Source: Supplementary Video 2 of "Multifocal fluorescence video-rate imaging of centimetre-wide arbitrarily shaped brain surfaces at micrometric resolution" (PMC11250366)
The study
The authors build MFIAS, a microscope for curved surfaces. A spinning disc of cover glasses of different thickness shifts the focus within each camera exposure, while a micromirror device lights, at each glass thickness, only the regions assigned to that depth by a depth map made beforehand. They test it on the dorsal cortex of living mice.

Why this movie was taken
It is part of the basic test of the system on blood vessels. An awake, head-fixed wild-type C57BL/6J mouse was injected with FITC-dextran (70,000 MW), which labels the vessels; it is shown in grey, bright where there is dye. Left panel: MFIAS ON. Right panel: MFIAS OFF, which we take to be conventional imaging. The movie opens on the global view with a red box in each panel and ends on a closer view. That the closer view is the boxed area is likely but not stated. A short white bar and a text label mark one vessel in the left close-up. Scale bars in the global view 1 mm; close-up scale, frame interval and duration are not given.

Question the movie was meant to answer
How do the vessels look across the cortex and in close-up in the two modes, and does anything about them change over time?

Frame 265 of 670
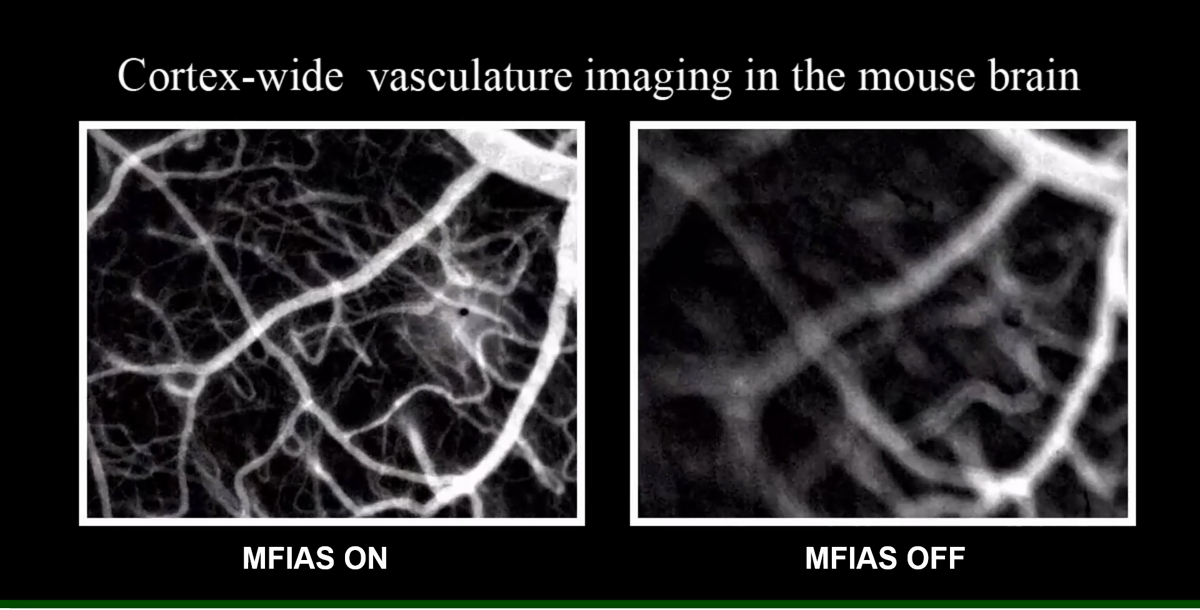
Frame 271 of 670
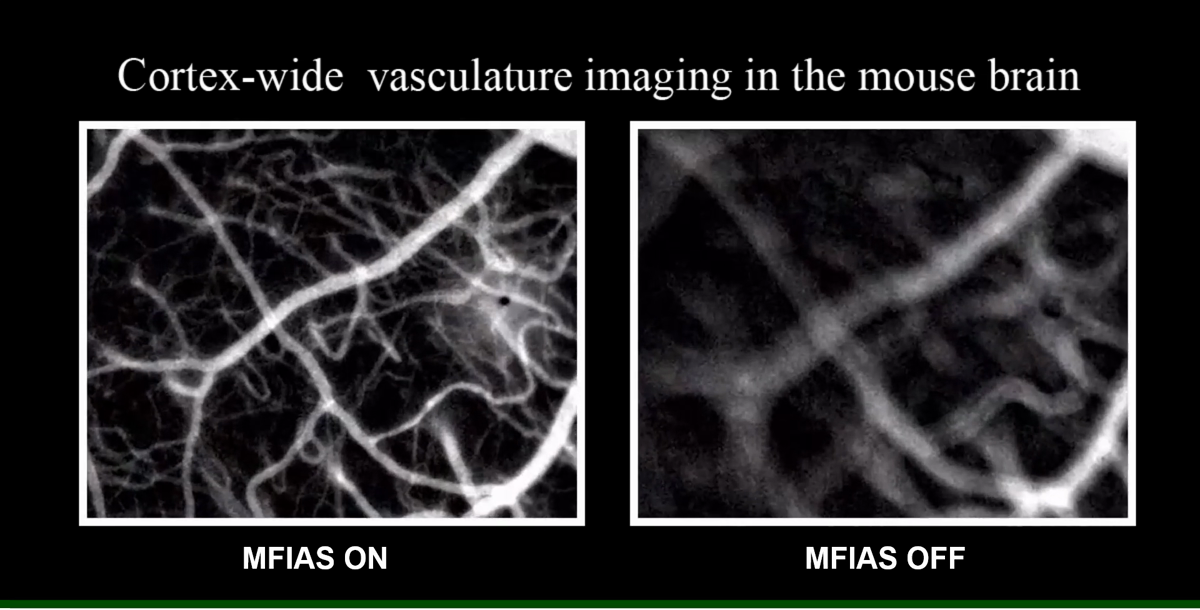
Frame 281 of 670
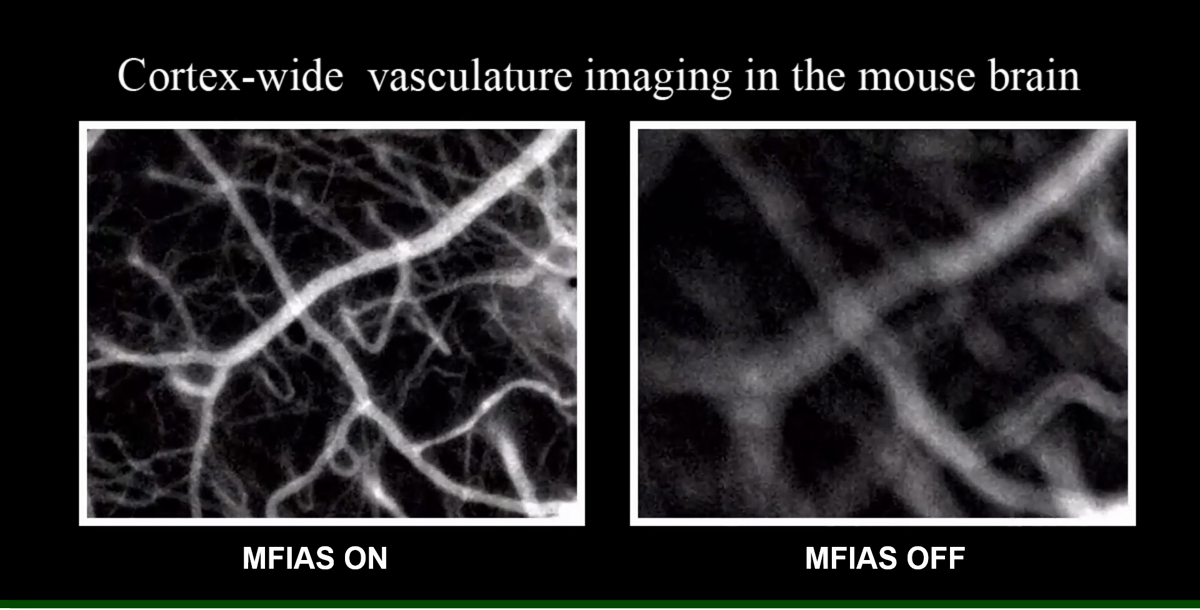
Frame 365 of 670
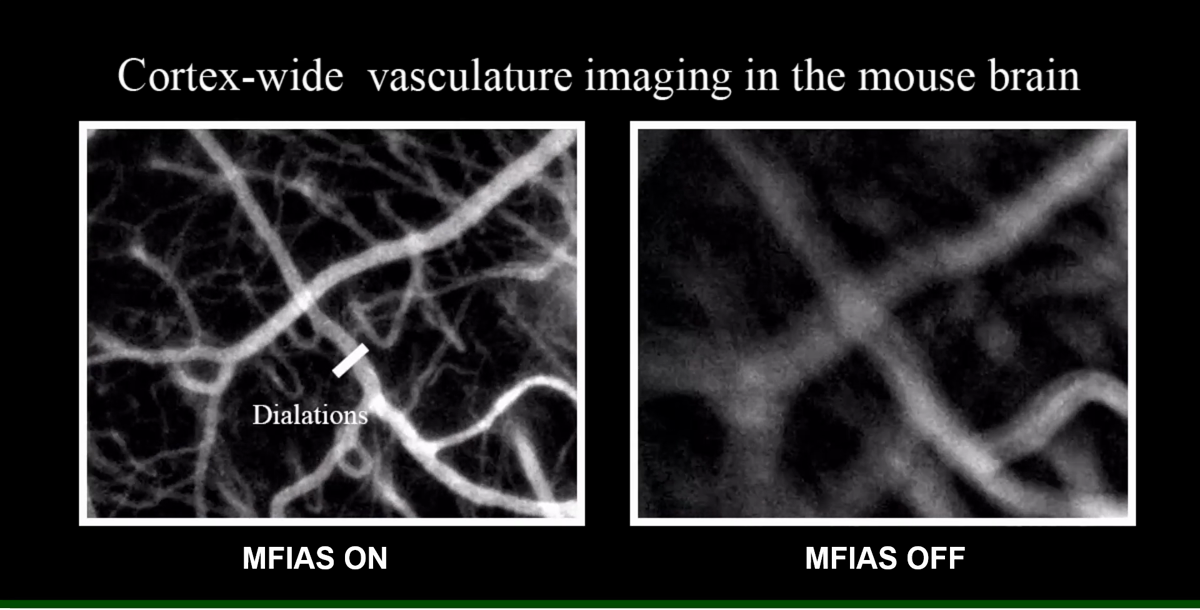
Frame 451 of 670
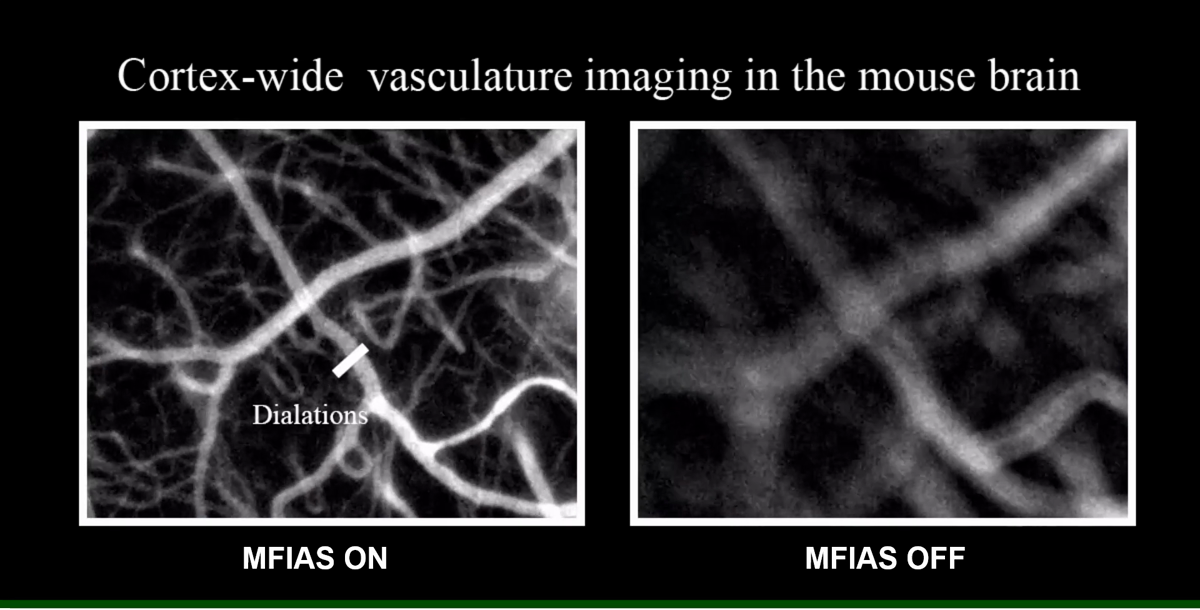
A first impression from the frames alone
Arteriolar dilation starts in the smaller branches, and the lateral segment lags on both rise and fall. The frames show one connected vessel set widening and returning while the vein it crosses keeps its width. By the notes' measurements, the side vessel and winding branch lead. The lateral segment reaches half its rise 10-20 frames later and is still wide at frame 451, when the medial stretch is already slimming. A pressure change or refocus felt everywhere should act together on all segments. If blood enters laterally, this order fits dilation conducted upstream through endothelium and smooth muscle (inference). If blood enters medially, it would be a downstream spread. No stimulus is shown, so the response may be spontaneous or related to arousal. This is one event of unknown duration.

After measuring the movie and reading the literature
Brain arteriole: one stretch shrinks back last
In one dilation event in one awake mouse, a small artery on the brain surface and its branches widened by about a quarter to a third and shrank back while the vein they cross kept its width, and one stretch of the artery was the last to shrink back.

The tests against come first. A conducted dilation should start progressively later with distance; along this trunk it does not: the lateral stretch and the two nearer medial stretches reach half their rise together. It should survive blurring; the branches' lead on the rise shrinks to about 5 frames with overlapping intervals. It should repeat; the only other trace, a weak rise of the same vessels in the global clip, has the lateral stretch early, not late. Flow direction, stimulus and neural activity cannot be tested here.

What is seen: in one event, in one vessel tree of one mouse, 6 of 6 arteriolar segments widen about 25-35 % and return, while 4 of 4 vein segments stay within about 5 % and the image moves by less than a tenth of a pixel. That is dilation, not refocus, and the authors label it in the movie.

The firmest part of the claimed order is the recovery. By edge position, 11 of 11 lateral pieces reach half fall after frame 456, against 11 of 34 elsewhere. Four width measures put the lateral fall last, and over the last quarter it trails all five other segments by 19-29 frames. At half fall, its lag behind the nearest medial stretch has an interval that includes zero. The side vessel undershoots, the medial trunk slightly, the lateral stretch not.

The branch lead on the rise is weaker. All 10 winding-branch pieces precede all 11 lateral pieces by edge position, but plain half-maximum width gives 8-9 frames and blurred width about 5. Fixed-threshold and intensity measures reverse it, and on the fall put some medial or branch segments after the lateral one. They follow a second brightness peak that I cannot explain, and the paper names local contrast enhancement for its vessel images.

So differences between segments are likely in this event, mostly in recovery. Their cause is open. Local control of each segment fits at least as well as conduction, which I put at 25 %. A speed of 1-2 mm/s near the published 1.15 mm/s follows only if playback is real time at 10 frames per second and the rise lead holds.

Fig. 2c and the supplement text show no timing. The nearest opened paper, PMC7481125, already reports upstream spread in awake mice. A 2023 paper on spontaneous propagation along pial arterioles could not be opened and may cover the rest. What remains is one example of slower recovery in one stretch.

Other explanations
1) Each segment controlled locally, lateral one slower, no conduction (about 45 %). For: step-like order, similar onsets, different undershoots; published onsets vary between arbors. Against: nothing measured; untested.
2) Display or measurement effect on the order (about 20 % for the order; about 1 % for the dilation). For: CLAHE is named in Methods for vasculature, brightness measures reorder segments, and blurring shrinks the rise lead. Against: edge, erf, FWHM and blurred FWHM all put the lateral fall last at half height.
3) Downstream spread from a medial supply (about 7 %). For: medial and branch pieces fall first. Against: layout, flow not measured.
4) Pressure change or refocus everywhere (about 3 %). Against: veins flat and motion tiny. Pressure acting on arterioles alone is not excluded.
5) Chance order in one event: cuts across all of these; with n = 1 it cannot be excluded, and the global clip hints that the order is not fixed.

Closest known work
Nearest opened: PMC7481125 (passages): awake mice, whisker stimulus, dilation moves from arterioles to the upstream pial artery at 1.15 mm/s, mean amplitude 7.5 %. Same: awake mouse pial artery with segment delays. Differs: stimulus, four mice, peak delays that grow with distance; here one event, no graded onset, larger amplitude.
PMC8270975 (passages): onset order varies between vascular arbors in cortex. Same: no fixed order. Differs: whisker stimulus.
PMC7556878 (passages): locomotion dilates pial arterioles by about 16-20 % on average and spontaneous dilations occur. Differs: no segment order in the passages.
PMC12361817 (passages): transient vasomotion in awake mice; cites waves along about one third of arterioles, in either direction, at hundreds of um/s.
PMC10581232 (Munting 2023; title only, open failed): 'Spontaneous vasomotion propagates along pial arterioles in the awake mouse brain like stimulus-evoked vascular reactivity'. Probably the closest; may already contain this.
PMC11257831 (Broggini 2024; title only, not opened).
Left as possibly new after the opened papers: only that one stretch recovers last and without undershoot in one event.

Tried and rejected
Sliding-window SD as the source of the brightness double peak: not supported, since noise is nearly uncorrelated between frames in most boxes; one box at the winding-branch root is the exception (0.53 at one frame), where the brightness itself changes. Graded onset along the trunk: not found. OFF-panel widths: show no change even in vessels known to dilate, so they test nothing; only intensity was used. Matching noise between global and close-up clips: no decision. Fixed-threshold and integrated-intensity timing: go against the order, given less weight because they follow brightness, not discarded. The second brightness peak is unexplained.

